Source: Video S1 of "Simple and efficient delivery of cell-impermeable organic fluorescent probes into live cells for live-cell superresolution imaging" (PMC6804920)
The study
The authors design peptide vehicles meant to carry fluorescent dyes that do not cross the cell membrane by themselves into living cultured cells. Cells are incubated with a vehicle and a probe together, then imaged, including by structured illumination microscopy (SIM), a superresolution method.

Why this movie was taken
It belongs to the live SIM part of the work. Live human U-2 OS cells were incubated for 1 h with the peptide PV-1 (4 µM) and a Tubulin probe (5 µM), a docetaxel-based molecule that binds microtubules, joined to a dye. Green shows this probe. The dye is probably Atto 488, judging from the colour; the paper also lists Atto 565 and Alexa 647 versions for this figure. Single panel, one channel. The printed clock runs from 00:00 to 04:15 (min:s) over 52 frames, so about 5 s per frame; "7 frames/s" is probably the playback speed. Scale bar probably 2 µm, as in the matching figure.

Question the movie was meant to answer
How do the labelled microtubules behave over a few minutes of repeated SIM imaging, and how does the brightness of the probe compare between the start and the end?

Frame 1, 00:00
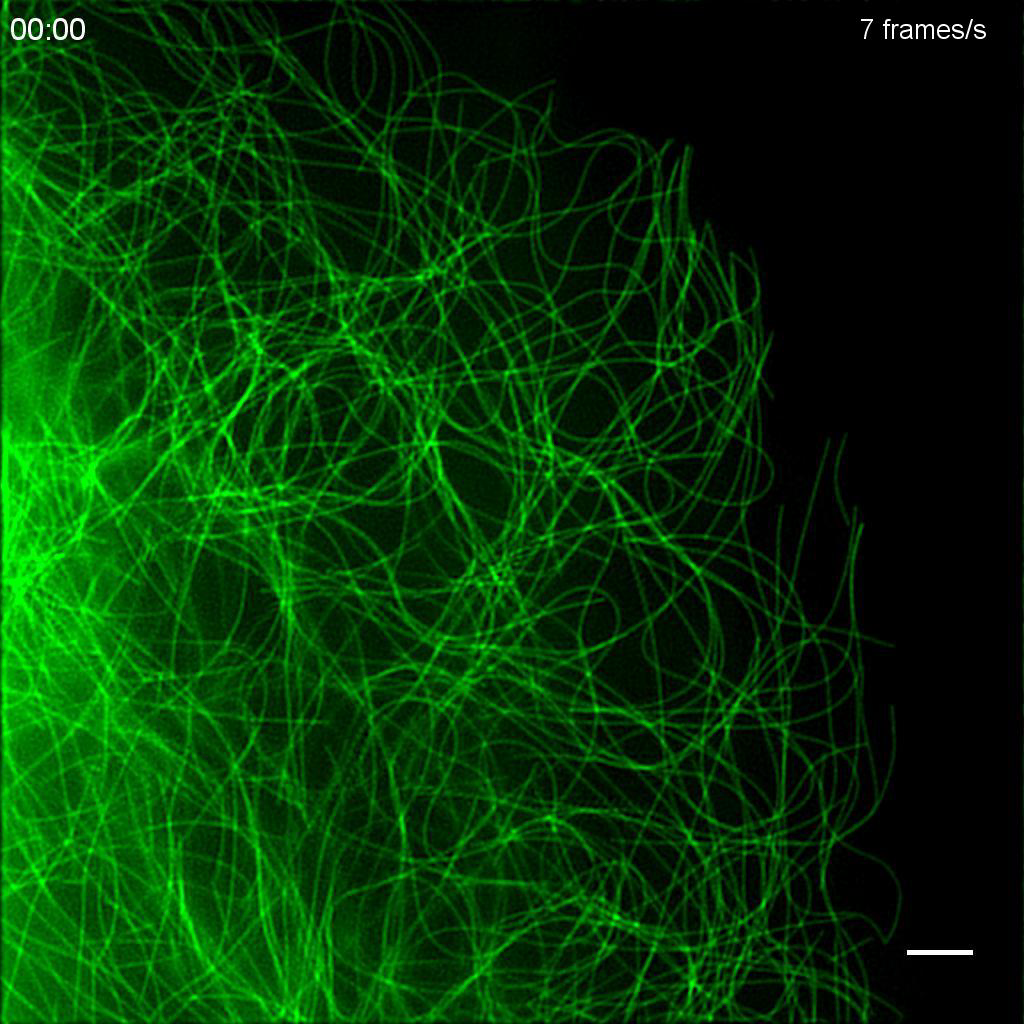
The tubulin probe has reached the inside of this living U-2 OS cell and decorates its microtubules, hollow polymers of α/β-tubulin that serve as tracks for motors and help support cell shape. Normally many grow from the centrosome or Golgi, and their outward-facing plus ends switch between slow growth and rapid shrinkage. The probe's docetaxel part binds β-tubulin on the inner wall of the polymer, so its signal reports assembled microtubules, but known taxane pharmacology says that enough of it also suppresses this switching. The dye should not cross the membrane alone; crisp filaments after an hour with PV-1 fit delivery into the cytosol, though this movie has no peptide-free control.

The interphase-like array is intact and extended. Filaments converge in a dense focus in the thick cell interior, probably near the centrosome, where the diffuse haze is likely out-of-focus polymer plus some unbound probe. In the thin periphery, single microtubules resolve, many buckled into arcs and loops, as expected when long polymers are pushed by motors, actin flow or growth against the cortex. Some run along the margin, and others stop there with visible ends. Those ends will test whether microtubules still grow, shrink or merely bend, while filament brightness will show how well the probe withstands repeated SIM exposure.

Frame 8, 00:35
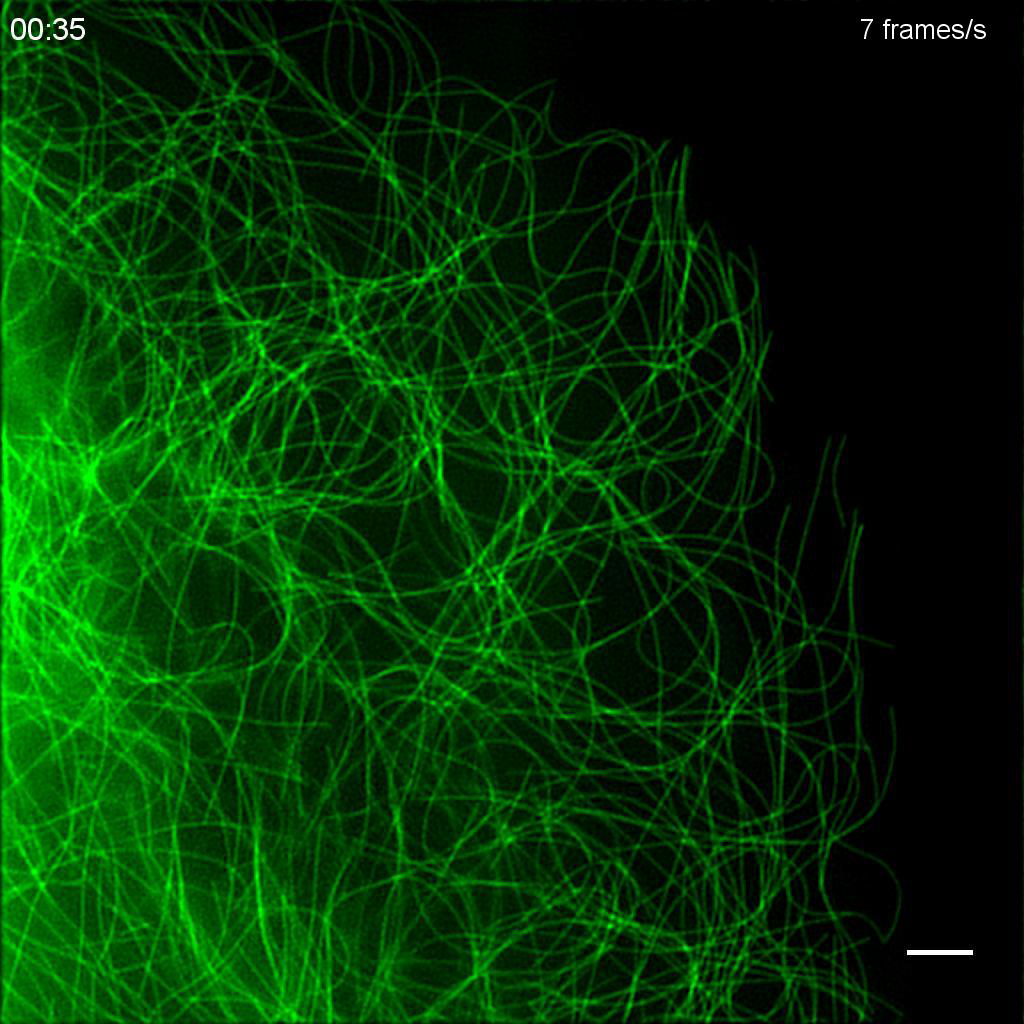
The microtubule array is being bent and pushed about inside the cell while its outer ends hold still. Between the dense focus and the periphery, filaments bow, shift sideways and regroup within seconds. One set curves progressively around a sparse patch of cytoplasm, and a hook-shaped microtubule appears beside it in the last 5-10 s. Farther out, a wide arc lashes at 00:05, stippled because it moved during the several raw exposures of one SIM image, and by 00:35 has drawn in by roughly a micrometre. Beside it, another filament begins to bow into a loop.

Kinesin or dynein pulling on the polymers is a likely cause, with actomyosin flow or organelle movement as alternatives. Changing focus may add to apparent appearances here.

At the margin, several free ends stay within a fraction of a micrometre of their starting places. Plus ends in untreated cells often grow several micrometres in this time, so these look paused, consistent with taxane stabilisation, although cortical capture could do the same. The interior motion thus probably reflects transport and buckling more than assembly. Probe signal is already about 6% lower across the cell, as expected from early bleaching.

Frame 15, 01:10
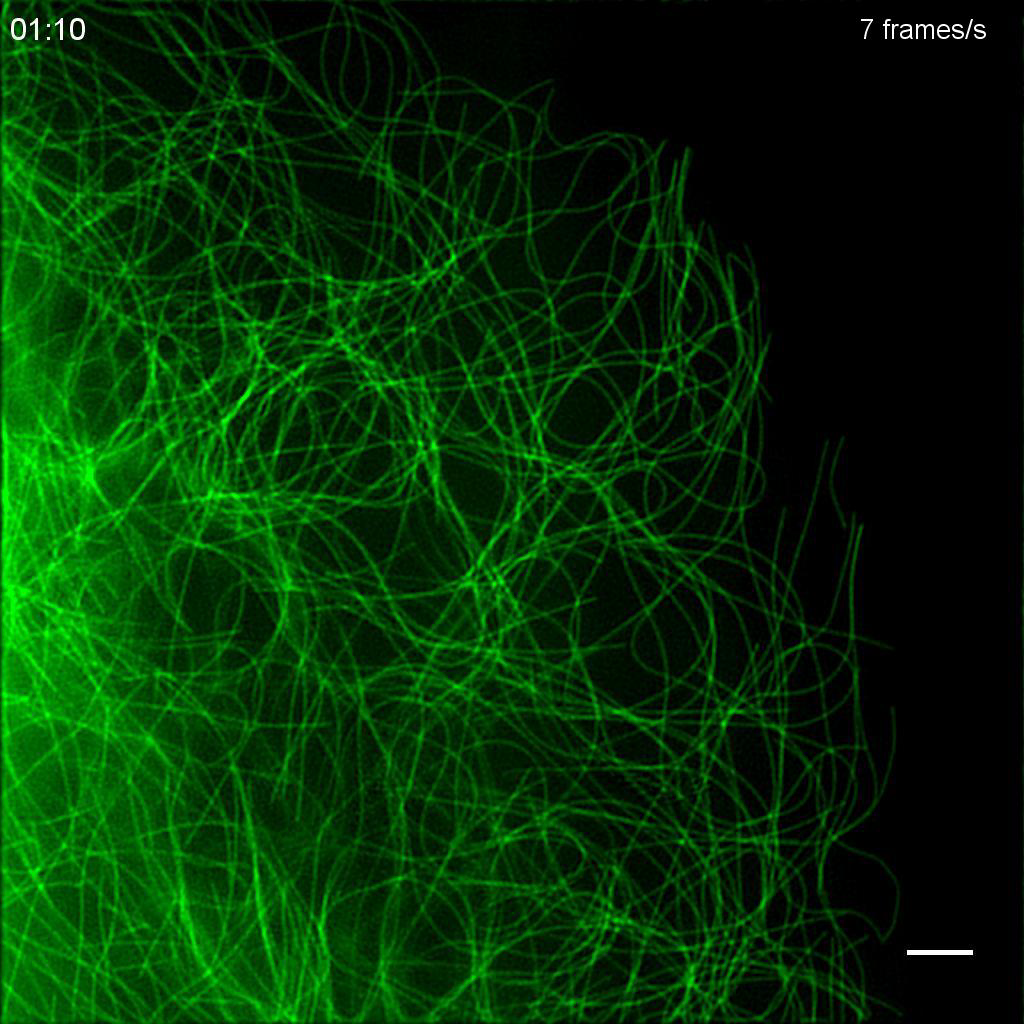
Forces inside the cell keep remodelling the deeper microtubules, while the margin stays mechanically and dynamically quiet. Around the sparse patch beside the dense focus, the hook-shaped microtubule is lost from view within about 10 s. By 00:50-01:00 curved filaments outline the patch as a rough ring, and by 01:10 a tighter loop a few micrometres across lies within it. Such quick re-bending fits motors sliding or buckling long polymers against crosslinks. The patch might instead hold an unlabelled organelle that pushes filaments aside, and the hook could have shortened or left the focal plane rather than straightened.

At the edge, the same free ends have moved only about 0.2 µm or less in 35 s. Most outer loops keep their shapes, but one bows about 0.25 µm farther toward the cell interior, and at 01:05 a straight free end peels away from the filament it had lain along. The persistence of the marginal ends strengthens the case for suppressed end dynamics, though without a probe-free cell, docetaxel cannot be separated from cortical anchoring. Probe signal on the filaments and in the interior haze has fallen together, to about 11% below the start, which points to bleaching rather than a focus change.

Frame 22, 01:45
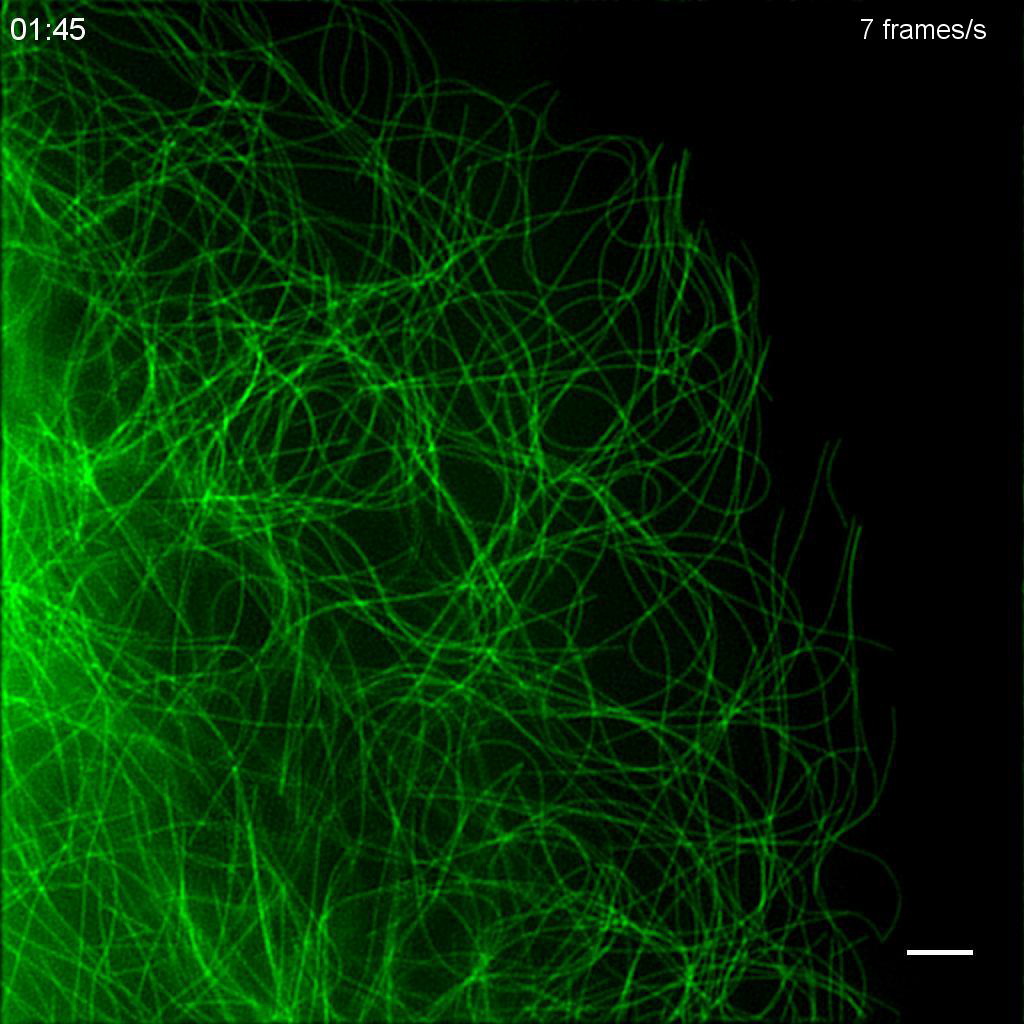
Motion in the deep cytoplasm comes in bursts, with individual microtubules being flung into new shapes rather than growing into them. The tighter loop inside the sparse patch relaxes into broader arcs within about 20 s, though a curved microtubule still crosses the patch at the end. At its outer border, a filament breaks into stippled fragments at 01:35, most likely because it moved while the several raw exposures of one SIM image were being taken. By 01:45 a smooth, strongly bent filament sweeps from there toward the periphery. Several micrometres of new curve in roughly 10 s is too fast for ordinary plus-end growth, so motor-driven sliding or sudden release of stored bending is more likely, although a filament entering focus could contribute.

The free ends at the margin still hold to within about 0.2 µm, again consistent with suppressed dynamics. Peripheral filaments remain crisp, but probe signal is now about 17% below the start on filaments and haze alike, a steady loss that fits bleaching under repeated exposure.

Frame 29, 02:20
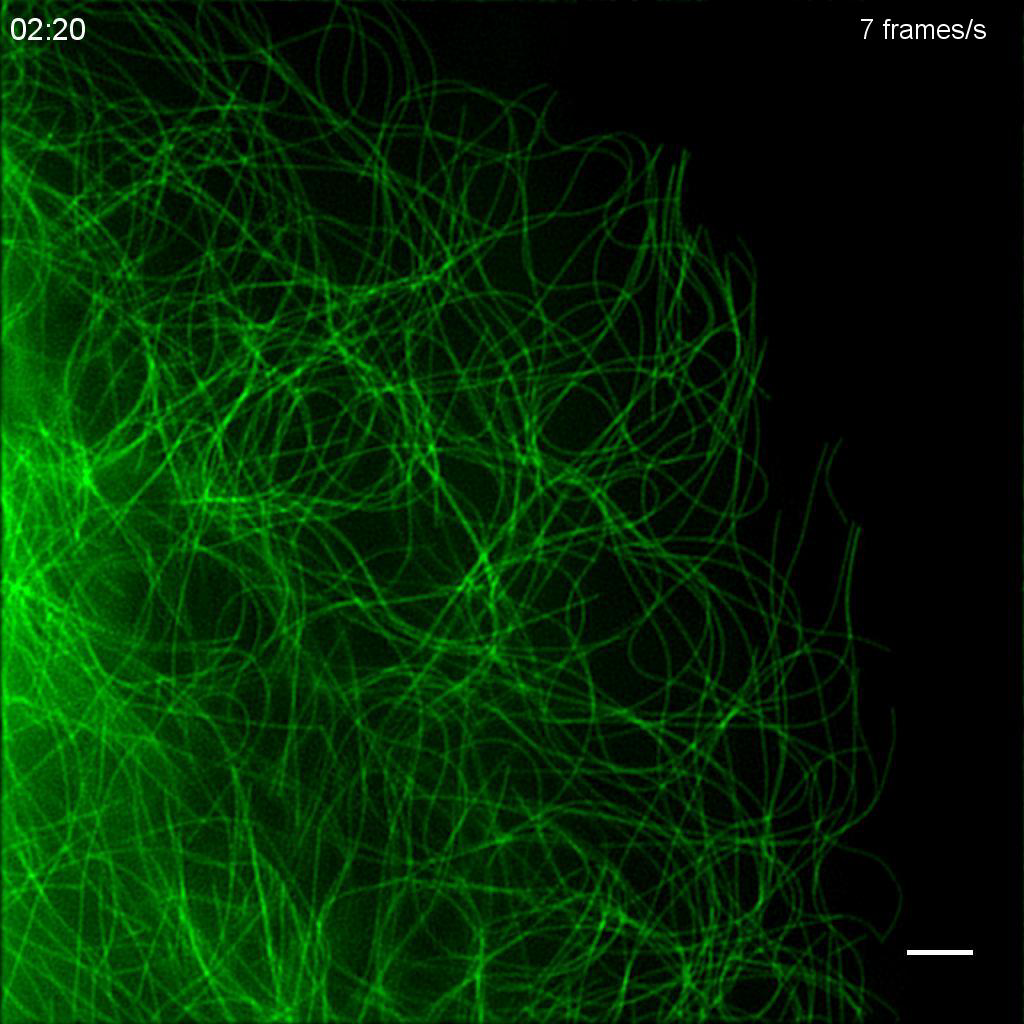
The deep microtubules are still being pushed about, but the patch's outer border now loosens. The bundled arc that bowed along it at 01:45 holds for about 15 s, then spreads into several thinner, separate filaments by 02:10-02:20. Individual microtubules slant across the patch, one of them stippled at 01:55, again probably from moving during the raw exposures. Filaments that bundle and splay this readily are probably linked only transiently, by motors or microtubule-associated proteins, so stored bending can relax. A small focus shift could mimic part of the thinning.

Free ends at the margin again stay within about 0.25 µm, with no rapid growth or shrinkage. One thin end does creep steadily inward, by about 0.35 µm since the start relative to the end beside it, which suggests very slow shortening or sliding of that one filament. One apparent end several micrometres inside the edge barely moves. Cortical capture explains that less easily, so it modestly favours taxane suppression, unless the filament merely leaves focus there.

Peripheral microtubules remain continuous although probe signal has dropped about 22% from the start, consistent with gradual bleaching and no visible loss of polymer.

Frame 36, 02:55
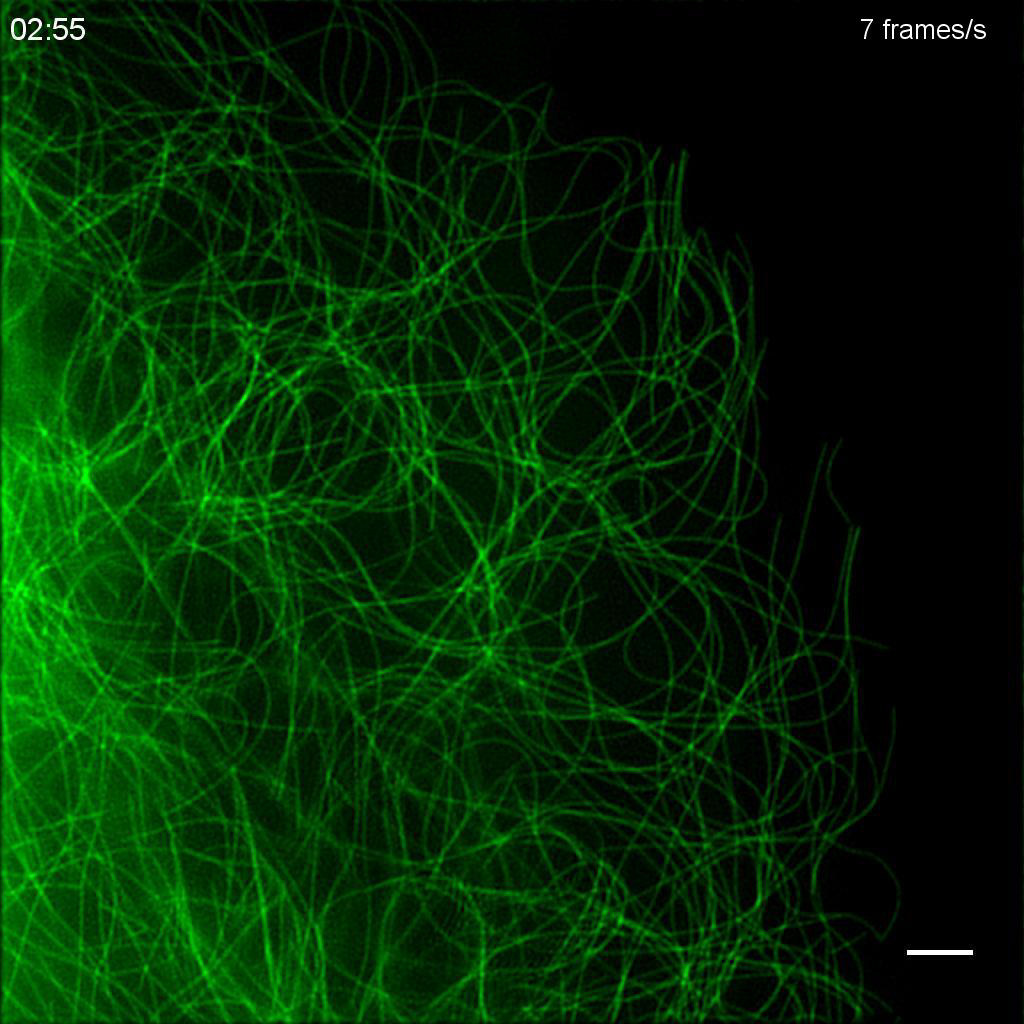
Forces in the deep cytoplasm bend microtubules back around the sparse patch beside the dense focus, after its border had loosened in the previous interval. By about 02:40 curved filaments outline much of a ring a few micrometres across, and this holds until 02:55, while a straighter filament from the dense region now slants across the patch. A similar outline formed near 00:50-01:00, so its return modestly favours a lasting obstacle, perhaps an unlabelled organelle, that motor-driven filaments wrap around. Repeated buckling of the same crosslinked filaments, or a small focus shift, could also produce it.

In the outer cytoplasm, one arm of a looped microtubule parts from a crossing point at 02:25-02:30 and leaves a free end about 0.6 µm away. An attachment may have let go, or the filament may have broken there. The new end then stays almost still for the next 25 s, as do the marginal ends, to within roughly 0.2 µm. An unprotected plus end would normally shrink quickly, so this quiet end fits docetaxel stabilisation, but it could be a naturally steadier minus end.

Filaments and interior haze are both about 25% dimmer than at the start, while the peripheral microtubules remain continuous, which fits gradual bleaching rather than depolymerisation.

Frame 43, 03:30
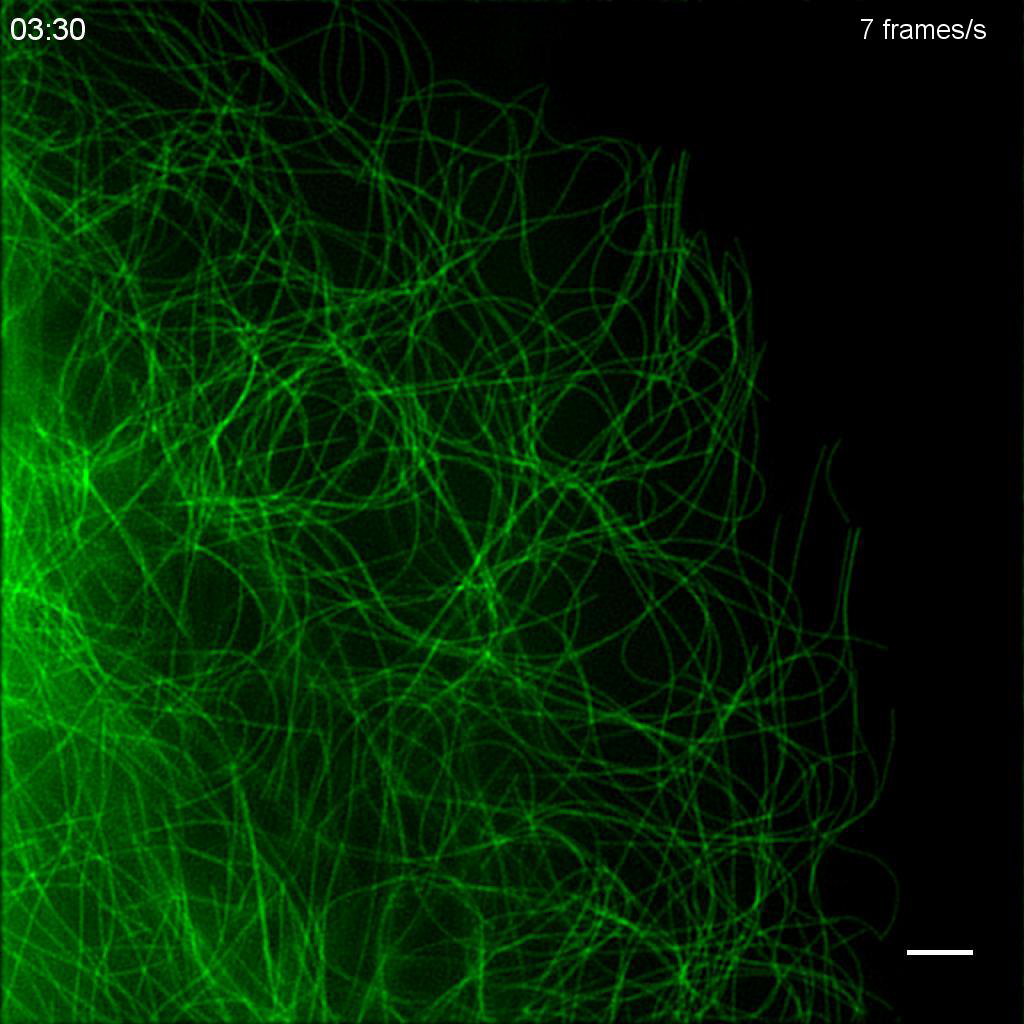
The sparse patch beside the dense focus now keeps its border: microtubules that had been repeatedly thrown into new shapes settle into one smooth arc, roughly 3-3.5 µm across, along its outward side. The arc is clear by 03:00-03:10 and lasts to 03:30 with only small shifts, while the slanting filament still crosses the patch. Filaments crossing its lower part move or fade from view by the end, and those beside the dense focus rebend. A bend this tight would normally spring straight, so something must hold it, probably crosslinks, motors or an unlabelled organelle within the patch. Its persistence slightly strengthens the obstacle idea, but an organelle marker would be needed to test it.

The free ends at the margin, including the end freed at 02:30 in the outer cytoplasm, show no rapid growth or shrinkage; the one thin end that creeps inward has lagged its neighbour by only about 0.5 µm since the start. End dynamics thus look suppressed even while the interior bends. Probe signal is about 30% below its starting level but peripheral microtubules are unbroken, as expected from steady bleaching without loss of polymer.

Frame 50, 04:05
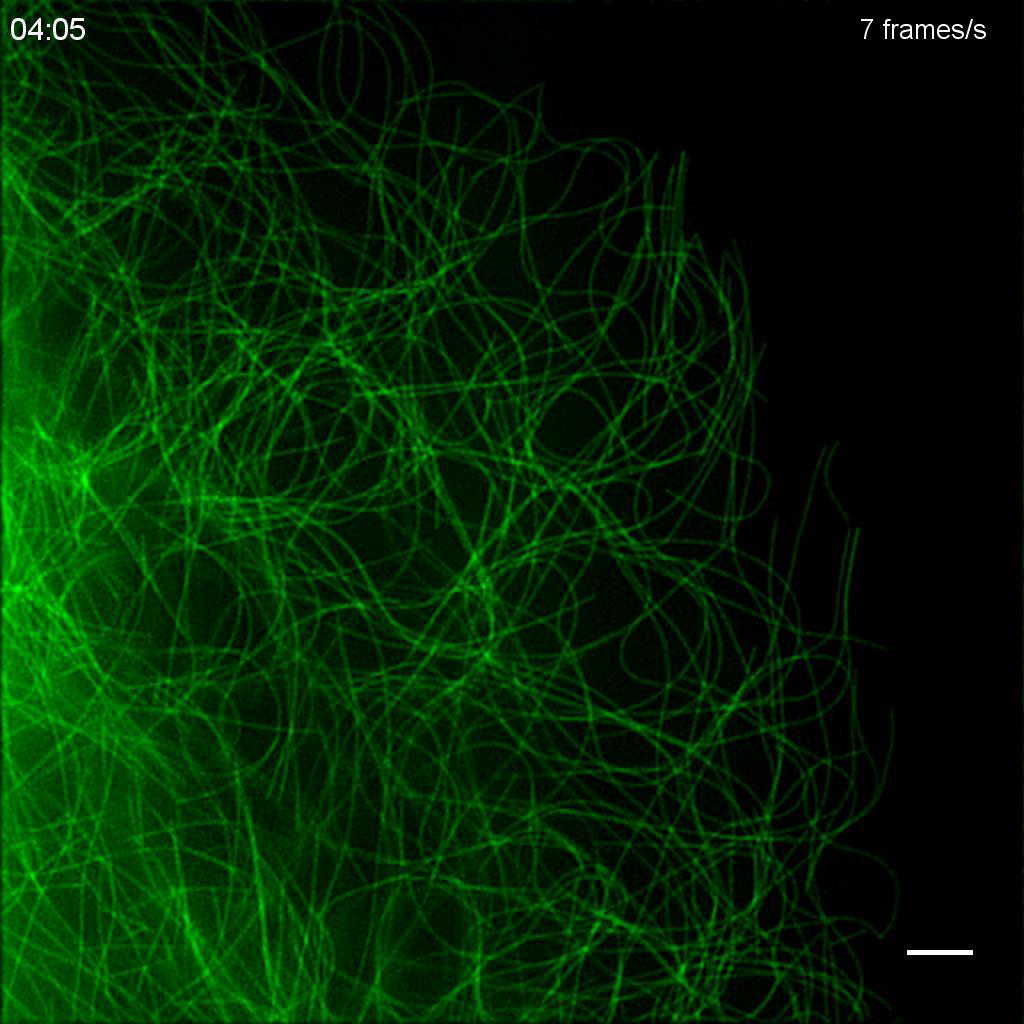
The microtubules keep bending between points that barely move, so the network behaves like flexible rods held at crosslinks and pushed in between. The arc on the outward side of the sparse patch straightens briefly at 03:35, then re-forms by 03:55 about 0.3-0.5 µm nearer the patch centre; the fainter curve toward the dense focus persists. A rigid obstacle of fixed size would not allow that inward shift so easily, so transient crosslinks become a stronger alternative. Nearby, a bright, bent bundle splays into thinner filaments after 03:45. Farther toward the periphery, microtubules between two crossing points gather into a smooth outward bow by 03:40-03:45 and hold it. In other epithelial cells such bends form when dynein drives part of a microtubule against a transient pinning point, and they relax when the pin releases (PMC4790857); motors probably compress these filaments in a similar way.

The free ends at the margin and farther inside remain within about 0.2 µm of their places over this interval, so assembly still looks paused, consistent with docetaxel. Probe signal is about a third below the start, yet peripheral microtubules are unbroken, so the probe bleaches steadily while the polymer persists.

